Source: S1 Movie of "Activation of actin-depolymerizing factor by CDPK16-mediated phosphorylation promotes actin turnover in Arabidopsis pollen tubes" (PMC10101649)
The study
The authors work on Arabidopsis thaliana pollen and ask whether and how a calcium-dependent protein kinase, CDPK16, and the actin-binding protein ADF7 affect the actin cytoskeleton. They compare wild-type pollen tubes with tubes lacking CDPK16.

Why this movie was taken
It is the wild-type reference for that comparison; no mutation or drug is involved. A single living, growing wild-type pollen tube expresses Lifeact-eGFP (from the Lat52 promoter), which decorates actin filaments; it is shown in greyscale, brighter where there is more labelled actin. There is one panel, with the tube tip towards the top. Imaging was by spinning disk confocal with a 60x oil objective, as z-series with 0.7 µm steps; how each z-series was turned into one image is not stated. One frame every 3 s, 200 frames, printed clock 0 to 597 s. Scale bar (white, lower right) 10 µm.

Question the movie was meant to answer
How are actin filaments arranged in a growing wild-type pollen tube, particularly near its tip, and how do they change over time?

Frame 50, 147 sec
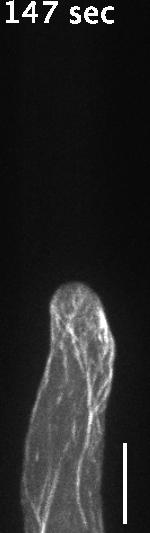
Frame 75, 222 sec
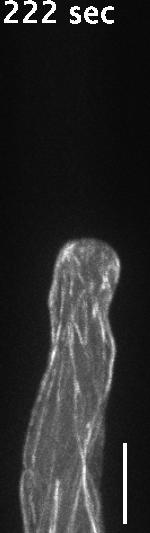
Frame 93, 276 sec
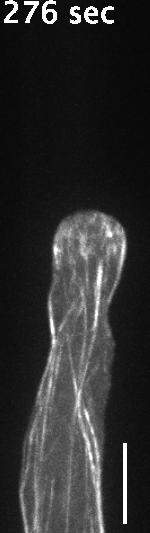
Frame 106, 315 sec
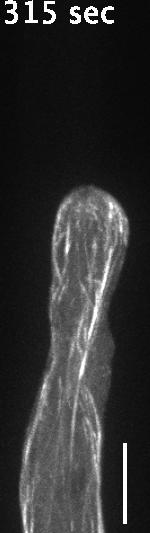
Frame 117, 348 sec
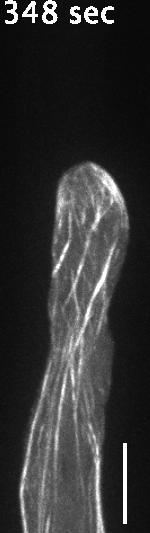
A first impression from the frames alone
A bright cortical actin tract marks the shoulder that is about to be left behind as the apex turns away. Seen: bright strands sit on this shoulder at about 99-168 s as it stops moving and becomes the first bulge. A tract lies on the newer shoulder at 303-357 s, and the apex has shifted away from it by 399 s. Another tract occupies the same flank at about 477-492 s, with a flank cable still there at 561 s, and the apex then moves to the opposite side. The summary cites only the middle episode, and three similar ones make the association more interesting. Inference: local bundling may exclude or divert vesicles and so end expansion there, or actin may stabilise where secretion has already stopped. The first and third delays differ, and tracts also appear on the other side, so causality is open.

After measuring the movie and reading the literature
Bright shoulder actin leads one turn, not all
In one growing pollen tube, a bright patch of actin formed on one shoulder of the tip about half a minute before that shoulder slowed its expansion, but only one of the three proposed episodes shows this clearly, and even there the opposite side had already sped up first.

The tests that would show cause (a vesicle marker, one-sided actin disruption, many wild-type tubes) could not be run here. What follows is timing in one wild-type tube and one mutant tube.

A pollen tube grows at its dome, and this tube wanders. The claim was that three times a bright actin tract marked the right shoulder before the apex turned away. I followed the dome outline, the local outward movement of the wall and the Lifeact signal just beneath it.

One of three episodes stands. From about 300 s the right shoulder brightens, roughly doubling by 354 s, while still expanding at about 3.2 µm/min. Actin passes half-rise at 312-315 s; expansion passes half-fall at 348-351 s and recovers at 402 s, after actin has dimmed (381-384 s). The order survives changes of outline method. Yet the left side had already sped up between 270 and 300 s, before right actin rose, so the growth site was moving first.

The other two do not stand as written. At 99-168 s strands are present, but the dome was already lopsided, the left is as bright and the right keeps expanding. At 477-492 s right actin is near a trough; real peaks lie near 440 and 567 s. The first fits weakly. Before the second, growth had swung left by 520 s with actin still even.

Counting every bright-shoulder peak in both tubes, 13 of 17 are followed by slower same-side expansion and 4 by faster. These overlap and were not compared with random times. Over the whole movie asymmetry opposes growth direction (r=-0.76), nearly without delay. Measured from the growth axis and detrended it is -0.22, not significant, and it turns weakly positive after 425 s. Geometry contributes, but predicts at most 0.09 of the 0.33 peak asymmetry.

In the mutant movie a left tract appears as left expansion wanes, but it persists and shows no significant lead; if anything actin follows earlier expansion. The CDPK16-eGFP tube is wavy too, so waviness does not require Lifeact.

The best reading is that bundles gather where the dome is slowing, as the growth site shifts. A local brake that reinforces a turn remains possible, as does rolling in z.

Fig 1 and the text report zone depth and turnover, not lateral asymmetry or turning. The link of apical actin to turning is already in print (stated in PMC6258422, a check, citing Qu 2017, which I could not open). Only the order within one episode may be new.

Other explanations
1. Actin tract suppresses local expansion and steers the tube (about 15%). For: 33-39 s lead and reversible recovery in episode 2; nominal 12 and 15-21 s leads at 429 and 528 s; 13 of 17 peaks followed by slower same-side expansion. Against: 1 clear event; opposite side sped up before it; last turn preceded its actin; left-side and S2 lags not significant; 4 of 17 peaks followed by faster expansion.
2. Pure geometry: a fixed angle lies further back, where actin is normally brighter, when growth tilts away (contributes; alone about 10%). For: correlation drops in growth-axis coordinates. Against: predicted asymmetry SD 0.047 vs 0.127 observed, maximum 0.09 vs 0.33.
3. Projection or focus: the tube rolling or bending in z brings bundles to one edge (about 10%). Untested; no z-stack, projection method not stated.
4. Brightness shifting the measured outline (about 3%). Against: timings unchanged across thresholds and local normalisation.

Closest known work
Nearest paper opened: PMC6258422 (formins), which says dynamic apical actin is 'directly associated with the growth and turning of pollen tubes', citing Qu 2017. Same link; passages read give no lateral timing.
Nearest by title, NOT opened: Qu et al. 2017 Mol Plant, 'Organizational innovation of apical actin filaments drives rapid pollen tube growth and turning'; not found in the open search. It may already contain this result.
PMC7744591 (opened): cortical apical bundles are vesicle tracks to the tip, inner filaments a barrier; actin in turning towards female signals remains to be documented. Tracks do not favour simple vesicle exclusion by the tract.
PMC6321563 (opened): bundle review, no lateral asymmetry in passages found.
PMC4892729 (opened): FIM5 keeps apical filaments at the cortex; no lateral timing in passages read.
MAP18 (Zhu et al. 2013, cited in PMC7744591; not opened): growth direction through F-actin.
PMC5293803, PMC6030205 (abstract openings only): secretion-site and ROP1/REN4 domain models.
Left as possibly new: only the order and reversibility on one shoulder in one episode.

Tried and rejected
Turn rate (derivative of centroid) vs asymmetry: r about 0 in main. Fixed-wall-row stop times: too noisy to order actin and stopping. Correlation without episode 2 weakens to -0.32 to -0.40 and is positive after 425 s. S2: no significant actin lead; instead actin FOLLOWS earlier expansion positively by 57-90 s (0.48 R, p=0.03; 0.68 L, p=0.055). Growth-axis, detrended asymmetry in S2: +0.21 at zero lag, no support. Not run: random-time null for the 17 peaks.

